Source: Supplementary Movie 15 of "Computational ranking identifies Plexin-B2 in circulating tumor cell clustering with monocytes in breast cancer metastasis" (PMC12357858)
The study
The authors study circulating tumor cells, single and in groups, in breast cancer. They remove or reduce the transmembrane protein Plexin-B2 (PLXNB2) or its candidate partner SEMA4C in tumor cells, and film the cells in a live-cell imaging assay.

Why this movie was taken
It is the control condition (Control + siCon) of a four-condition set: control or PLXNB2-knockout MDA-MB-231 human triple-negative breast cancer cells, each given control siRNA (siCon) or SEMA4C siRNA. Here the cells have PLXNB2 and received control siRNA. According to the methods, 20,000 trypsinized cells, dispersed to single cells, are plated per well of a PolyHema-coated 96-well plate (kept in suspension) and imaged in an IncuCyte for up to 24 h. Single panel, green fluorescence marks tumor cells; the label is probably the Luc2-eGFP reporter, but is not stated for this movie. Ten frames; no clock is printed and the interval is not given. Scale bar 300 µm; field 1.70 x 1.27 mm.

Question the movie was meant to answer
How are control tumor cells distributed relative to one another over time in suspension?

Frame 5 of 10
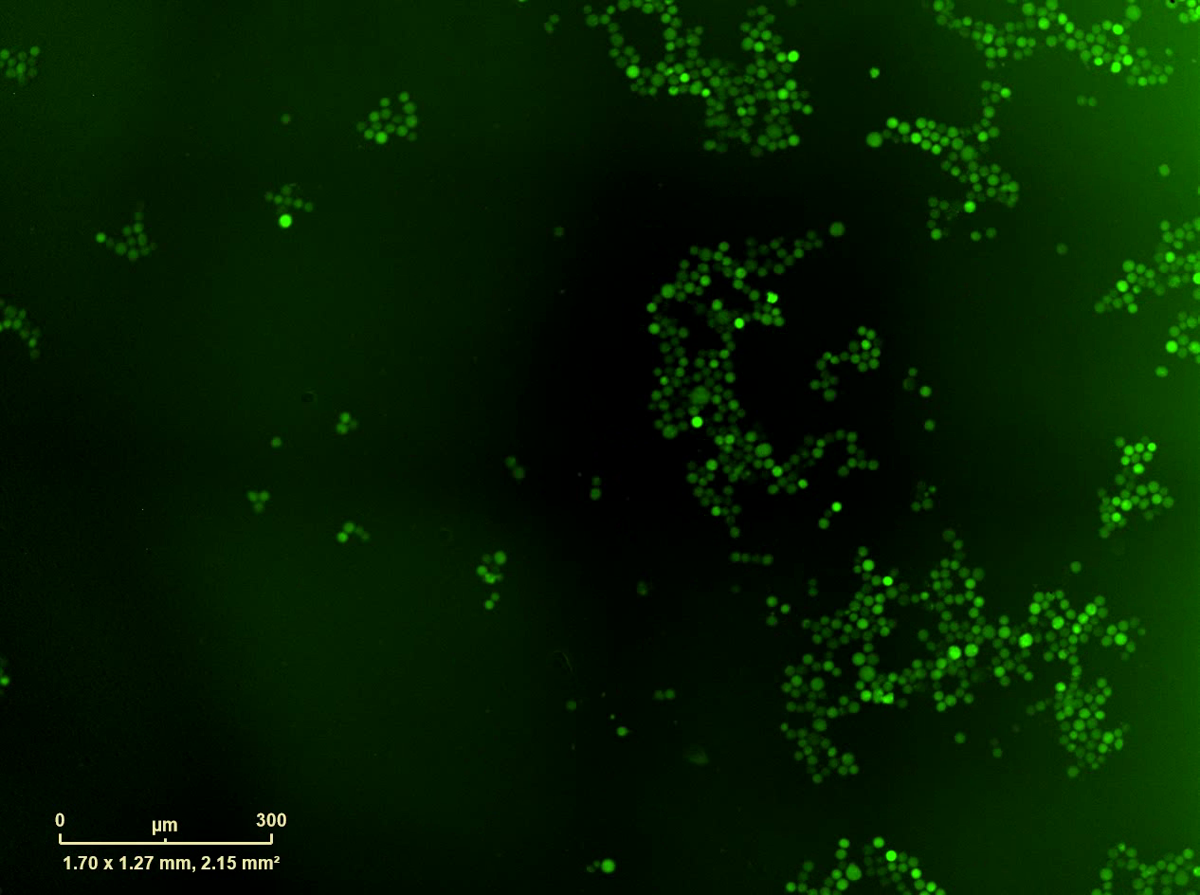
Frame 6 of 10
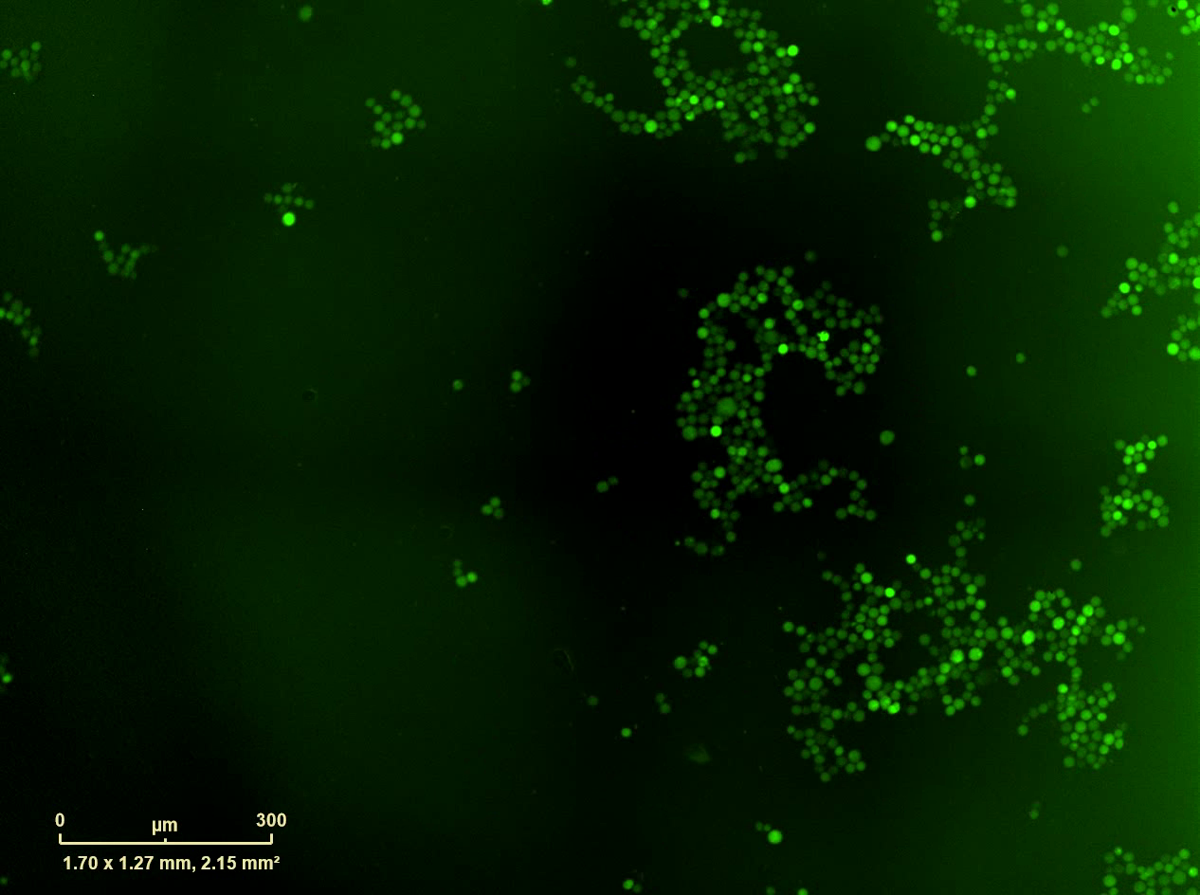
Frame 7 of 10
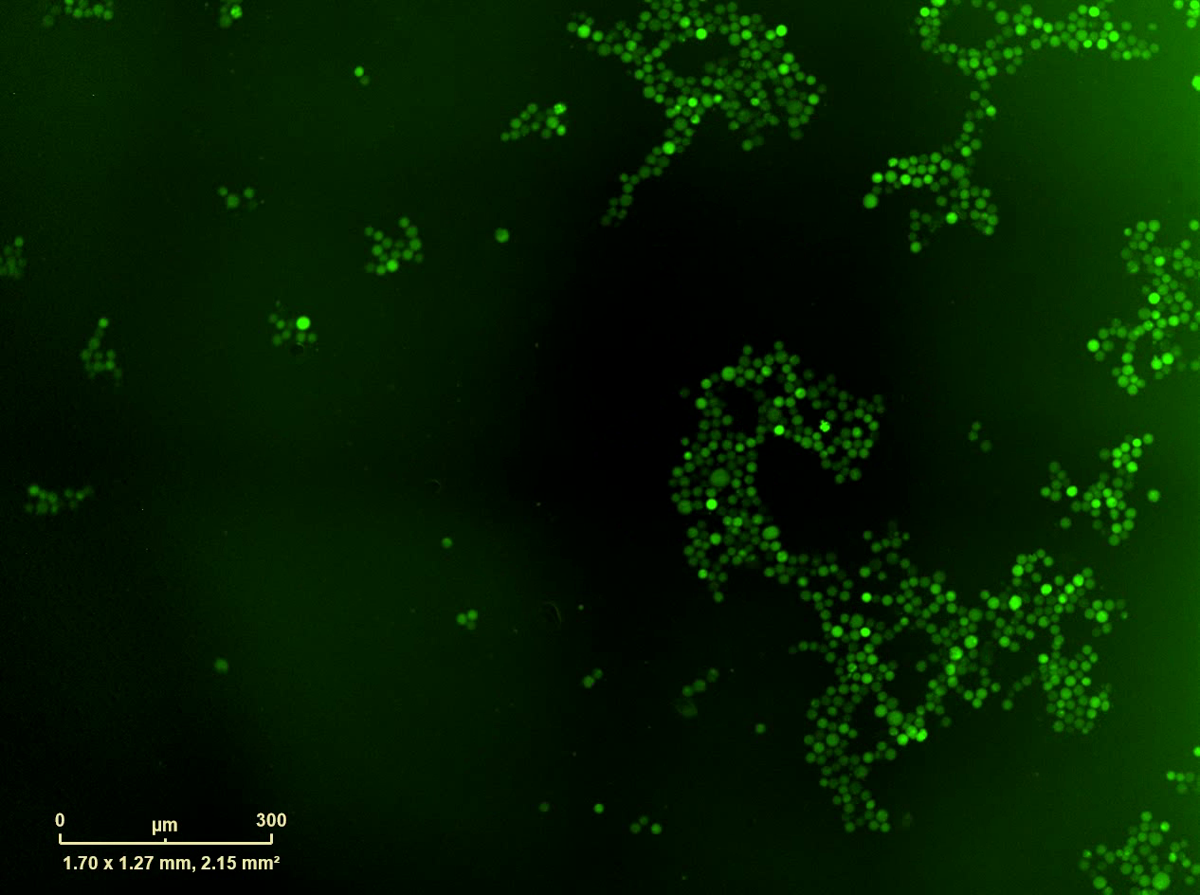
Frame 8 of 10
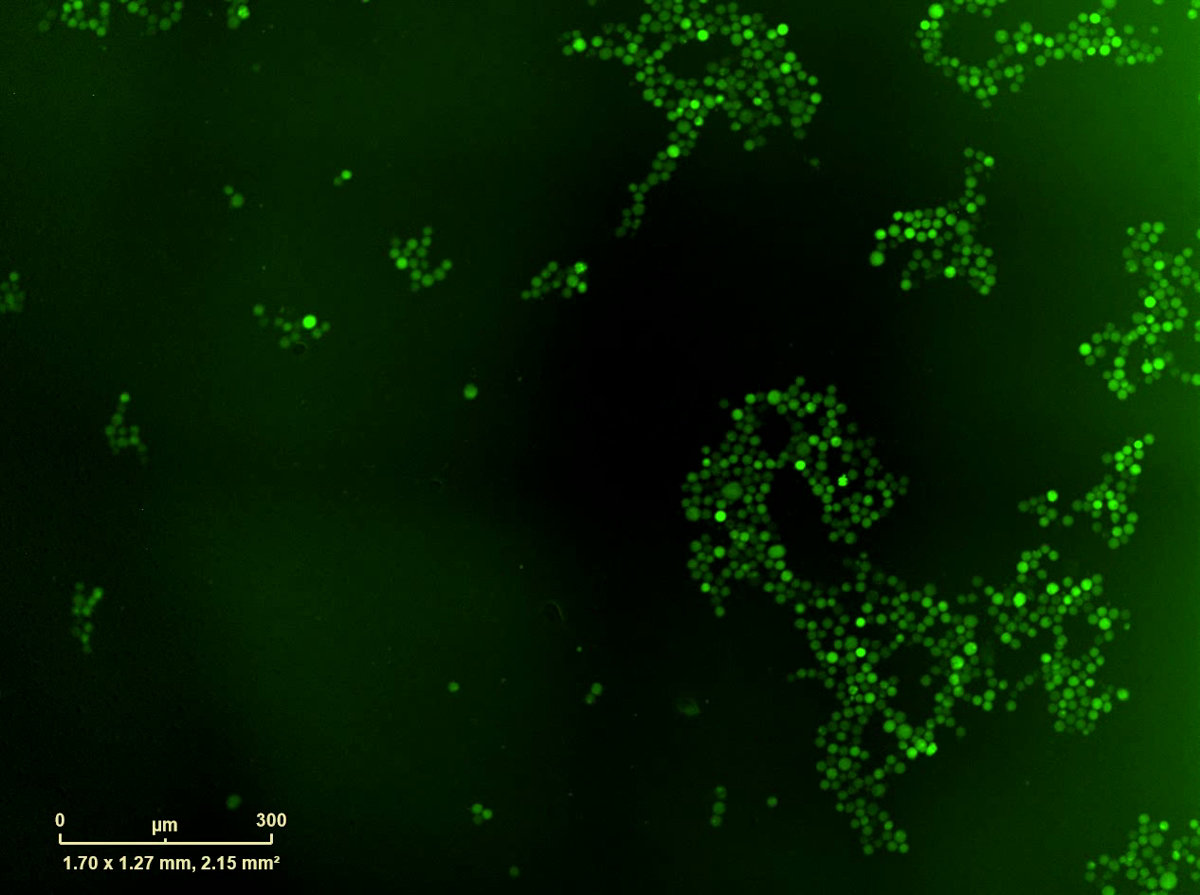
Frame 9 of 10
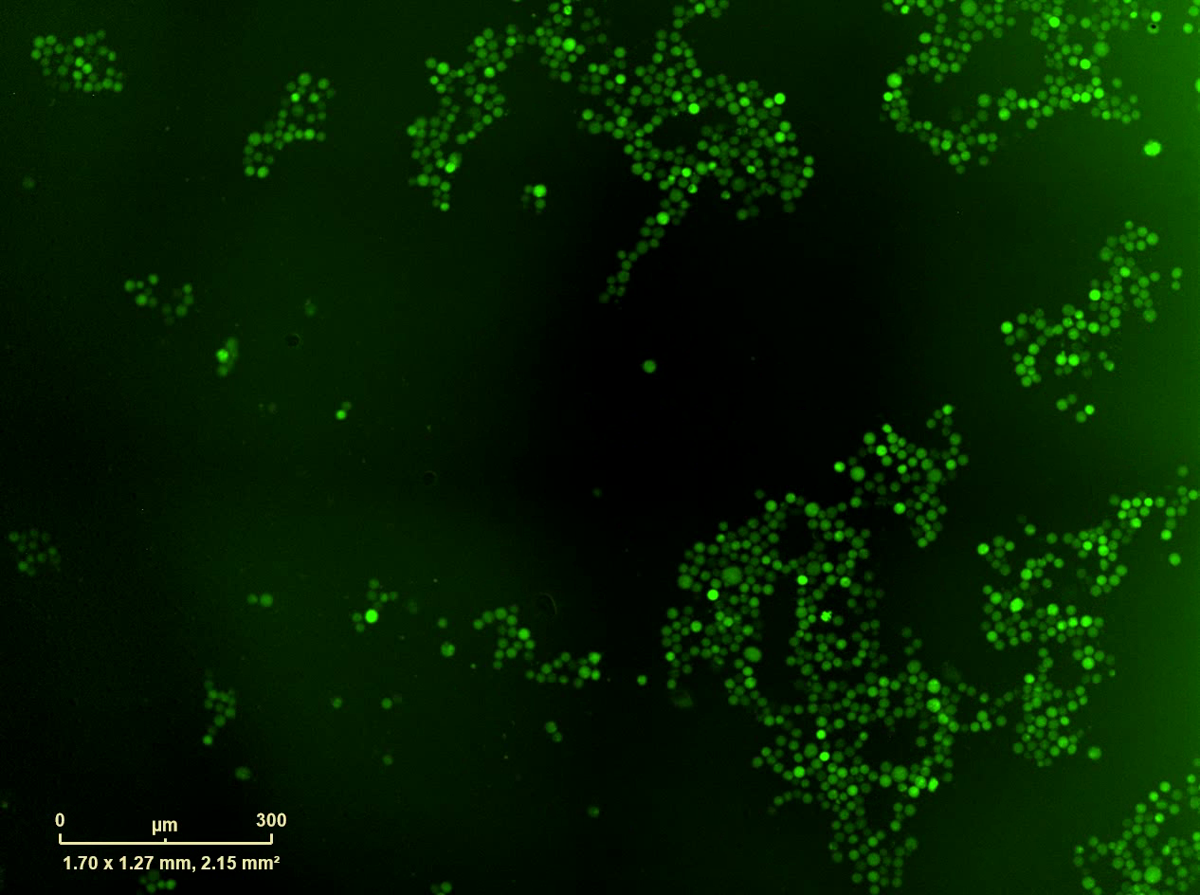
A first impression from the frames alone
A sheet of suspended cells curls progressively and closes its cleft into a ring. Seen: from frame 5 to frame 9 the mouth of the C narrows step by step. The inner arm swings farther than the outer side and docks on the lower-right network, leaving an elongated hole. The concavity keeps closing although the sheet translates and the drift changes. Inference: a rotational flow or a push from the network could do this. A persistent tendency to fold could also mean cells at the concave edge gain contacts, or that edge cells pull. That would be an active or adhesion-driven way of closing gaps without visible cell flattening. The background predicts grouping, not directed closure.

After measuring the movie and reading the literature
A C-shaped tumour-cell raft folds shut while drifting
One C-shaped raft of floating breast cancer cells bends step by step until its free arm meets a neighbouring raft, but with only three gaps tracked (two narrowing, one opening) the cause cannot be settled, and uneven drift of sticky rafts is the likelier explanation.

What cannot be tested comes first. No beads, inhibitor or survey of many rafts exists in these files, and interpolating drift from other rafts explains little of the motion (RMS 49->44, 80->62, 43->33, 115->55 px). The cause is therefore inferred, not shown.

What is seen is clear. Loose tumour cells on a non-stick surface gather into rafts one cell thick, and one near the centre takes the shape of a C. Individual bright and large cells can be followed from frame 5 to 9. In 4 of 4 steps the arm turns relative to the body: -76, -66, -50, -31, -16 degrees, and the arm cell approaches the lower lip from 213 to 114 um. Patch registration agrees. An islet joining the arm adds to the first step, the neighbouring network supplies the far side of the 'ring', and an elongated gap remains. Frame 10 copies frame 9, so the outcome is unknown.

Is it a tendency to close gaps? Three concavities were tracked, all in this movie. The C and a second forked raft narrow; the V of the lower-right network opens in 3 of 3 steps, by 43, 13 and 58 degrees. Two to one is no basis for a rule. Holes are equally mixed. The one inside the C is not smaller in frame 9 (2594 to 2910 um2), one other is flat, and two shrink by about 16-17%. A bridge between rafts tears, while the C body shortens from 117 to 101 um.

I favour uneven drift with a sticky ratchet, at 0.6. From 7 to 8 the free arm and a separate, newly detached raft both move about 55 px down, while the docked body moves about 15. From 8 to 9 the C turns clockwise and the adjacent network counter-clockwise, as beside a downward stream. A held raft with a free arm would then hinge, and touching cells stay together. Against this, in 5->6 no outside flow is visible, and the C's own gradients there look like plain turning. Active or adhesive closure stays possible at 0.28.

None of five other movies shows a comparable fold by eye, though large rafts are few in the knockdown and knockout ones.

Fig. 4f,g, this experiment, gives stills, cluster area and number only; Fig. 3 likewise. Folding was not found in the text and supplement passages searched. The nearest opened paper, PMC7847029, describes gathering and compaction of MCF-7 clusters with holes. What remains new is one measured fold of one raft. Minute-scale imaging with beads, and a count of closing against opening rafts, would decide.

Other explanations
1) Active or adhesion-driven closure (contacts gained at the concave edge, edge contraction, compaction): 0.28. For: fold in 4 of 4 steps; a second forked raft narrows in 2 of 2 steps (117->87, 85->78 um; relative rotation 37 and 8 degrees); two holes shrink about 16-17% and the C body shortens; outside flow explains little; Movie 9 rafts look denser with time (by eye). Against: the C's own hole is not smaller; the network V opens in 3 of 3 steps; a bridge tears; a bent chain in Movie 16 straightens (by eye). 2) Push from the network: 0.05; folding in 5->6 precedes contact. 3) Recruitment of islets alone: 0.06; contributes in 5->6 but cannot rotate tracked cells in 6->9. 4) Imaging or stage artefact: 0.01.

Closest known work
Nearest opened: PMC7847029 (passages), MCF-7 clusters gathering and compacting in low-attachment wells, with actin-dependent protrusions and holes excluded from area. Same: non-adherent breast cancer rafts with holes, changing shape as they aggregate. Differs: other cell line, centrifuged round-bottom wells or micro-wells, no tracked folding of an open C in the passages read. What is left as new: only a per-cell measurement of one MDA-MB-231 raft folding 60 degrees. PMC5828067 (opened, passages): same group's area-reduction assay, holes masked; no folding found. PMC7787963 (opened, passages): fibroblasts on poly-HEMA flat wells, cell velocity and compaction; no folding found. PMC4309897 (not opened, abstract): contractile closure of gaps in an attached epithelium over non-adherent areas, the analogue of the active reading. PMC8358026 (not opened): ICAM1 and homotypic clustering.

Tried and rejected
Duplicate or jump frames (frame 10 is a copy; others distinct). One rigid rotation of the whole C (rejected: arm and body differ in 4 of 4 steps). Prediction of C motion from other rafts by distance weighting (mostly failed). Uniform shrinkage of holes (mixed: the C's hole not smaller, one other flat, two smaller, one growing 5388->5769 um2 in frames 7-8 and not found in frame 9). Opposite-sign control: the same registration finds an opening concavity (network V). Segmented mouth area was not used as the main measure because it depends on the closing radius.

